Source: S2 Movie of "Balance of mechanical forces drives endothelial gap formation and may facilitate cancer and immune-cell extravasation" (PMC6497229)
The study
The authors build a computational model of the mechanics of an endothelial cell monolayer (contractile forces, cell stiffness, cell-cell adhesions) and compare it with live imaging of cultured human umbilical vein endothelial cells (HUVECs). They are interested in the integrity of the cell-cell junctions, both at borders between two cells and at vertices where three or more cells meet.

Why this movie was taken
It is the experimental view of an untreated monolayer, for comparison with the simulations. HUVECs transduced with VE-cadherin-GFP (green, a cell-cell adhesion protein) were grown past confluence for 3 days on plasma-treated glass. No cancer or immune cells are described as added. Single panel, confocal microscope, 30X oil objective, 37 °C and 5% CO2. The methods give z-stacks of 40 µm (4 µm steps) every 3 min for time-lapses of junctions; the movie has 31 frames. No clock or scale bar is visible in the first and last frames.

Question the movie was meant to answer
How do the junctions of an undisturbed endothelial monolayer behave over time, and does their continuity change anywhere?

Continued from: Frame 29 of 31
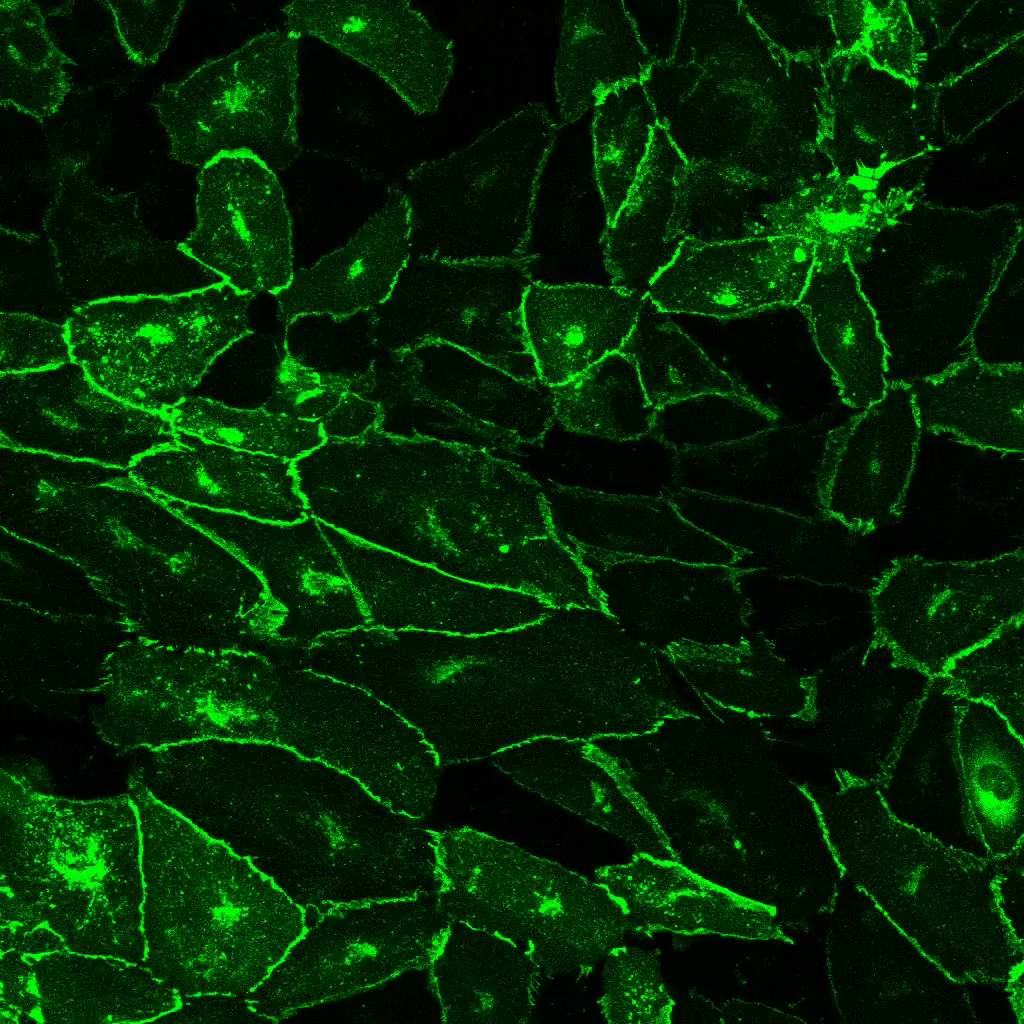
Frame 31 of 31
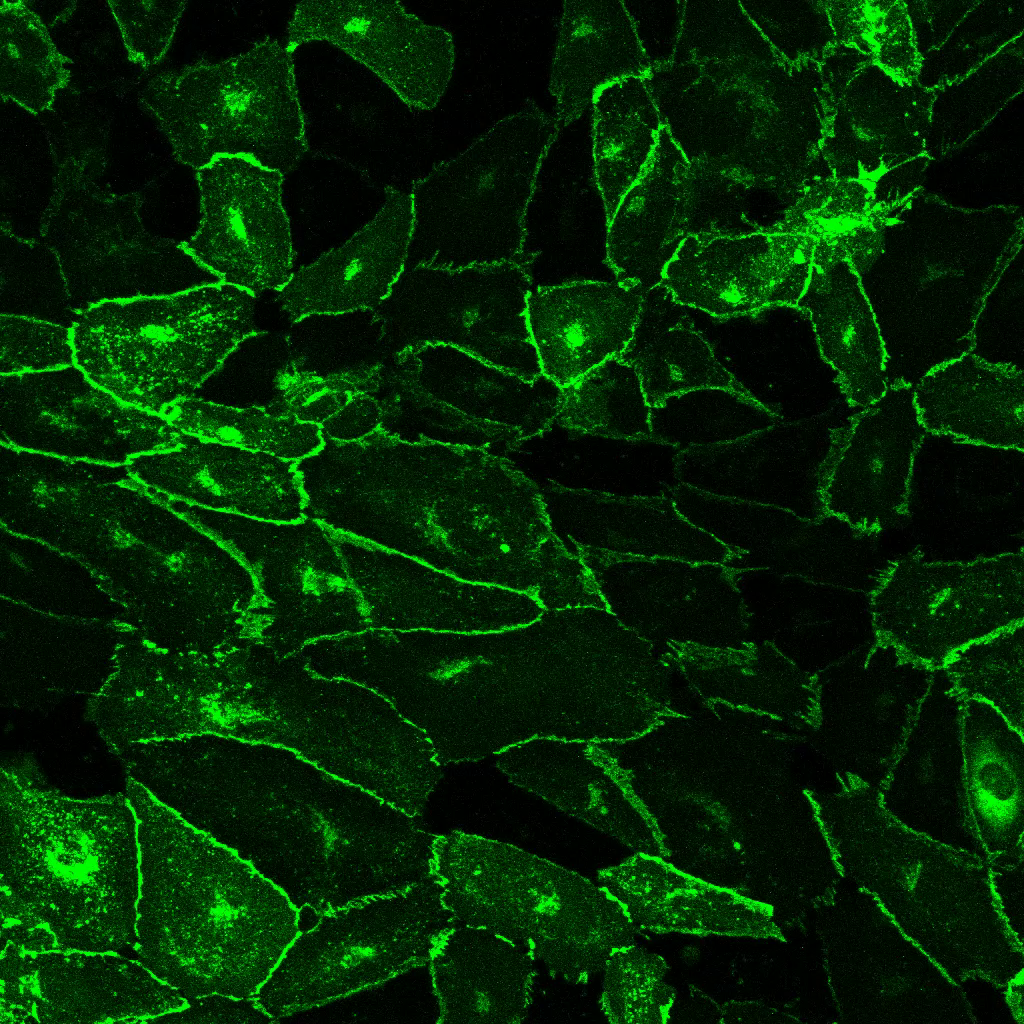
The monolayer keeps opening and remodelling at vertices to the end. Where the bright cell below the clumpy one met the polygonal cell, its pointed corner withdraws progressively and turns blunt, so their VE-cadherin edges separate; contraction probably outpulled the few bonds at the point. A dim neighbour's signal fills the space, so direct contact is lost without evidence of a through-gap. The earlier opening beside the tall cell persists, still as dark as the unlabelled areas, but loses its round outline. The small cell's thread disappears late, probably by detachment or retraction, just as the tall cell's bowed border flattens, suggesting redistributed tension.

At the spindle tip, the mesh splits late into separate serrated strips, while the large cell's upper border fragments into short pieces. Two-cell borders can therefore lose continuous label too, although dim signal spans the site and no through-gap is evident.

Over the movie, most of the breaks I followed arise at vertices and several reverse, whereas long two-cell borders usually hold; the dark spaces around the large bright upper cell were exceptions along two-cell borders, and both resealed. Intrinsic contraction and adhesion turnover could explain this, but neither was measured here.

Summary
An endothelial monolayer stays sealed by renewing VE-cadherin bonds between neighbours while actomyosin, linked to them through catenins, pulls on the contacts. Over about 90 minutes, assuming 3-minute intervals (the first step shows enough change for three or four), the sheet remodelled constantly without falling apart. The spindle-shaped cells largely kept their long borders. Other junctions switched form: the large cell's lower border went from serrated (24 min) to mostly smooth (36 min), probably as radial pulling gave way to tension along the border. The large bright upper cell had a dark pocket against its lower neighbour from the start, which closed by 42 min; its contact with the bright cell beside it opened at about 24 min and was relined with VE-cadherin by about 48 min. The vertex at the lower end of the descending border opened from 9 min, resealed by 27, lost label again at 57 and was relinked by 72. The spindle-tip vertex condensed by 48 min, lost its labelled link at 63 min, and ended in separate serrated strips. A small dark space below the tall cell appeared at about 57 min, more than tripled in one step at 75 min and stayed open at 90. The clumpy cell extended and withdrew spikes and thin sheets while its central VE-cadherin mass brightened.

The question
The movie answers partly. Junctions in this undisturbed monolayer are dynamic, and VE-cadherin continuity does change without added cells or drugs. Openings as dark as the unlabelled areas appeared at vertices: the lower end of the descending border (frames 4 to 9), the lower-left vertex (closed by frame 28) and the vertex below the tall cell (from frame 20). They also appeared along two-cell borders, around the large bright upper cell (both resealed by frame 17). At the spindle tip and between the bright and polygonal cells (frame 31), label was lost but dim cell signal filled the space. Two-cell borders usually held, but the large cell's upper border fragmented by frame 31. Uneven reporter expression means unlabelled cells could fill even the darkest areas, so through-gaps are unproven. Not every event was counted, and neither force nor permeability was measured, so vertex preference and cause remain inferences.

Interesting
First, the tall bright cell regained its upper junction (frames 9 to 15), then lost continuity at its opposite end (first signs at frame 20, abrupt opening at frame 26, when its upper border began to bow). Tension may pass across one cell, so that sealing one contact loads another. Confidence is low, from a single example with a delay; laser-cutting one junction while tracking the opposite one would test it.

Second, small round VE-cadherin loops appeared near vertices, beside the small bright cell (frames 25 and 31) and between lower bright cells, where one assembled and enlarged from frame 28 to frame 31. Inside, the latter darkened but stayed brighter than the unlabelled areas, so it may be a membrane fold or new overlap rather than a pore. The loops are clear, their nature is not; a uniform membrane label plus a matrix-bound permeability tracer would separate these.

Third, internal VE-cadherin became more compact in several cells, including the large cell, whose cluster spread shrank by roughly a third between frames 2 and 30; the speckled cell stayed dispersed, so this was not universal. It could be Golgi or endosomal regrouping linked to junction turnover. Confidence is moderate for the change and low for the cause, since focus drift or light stress could contribute. Golgi and Rab11 markers, with reduced-light controls, would test it.

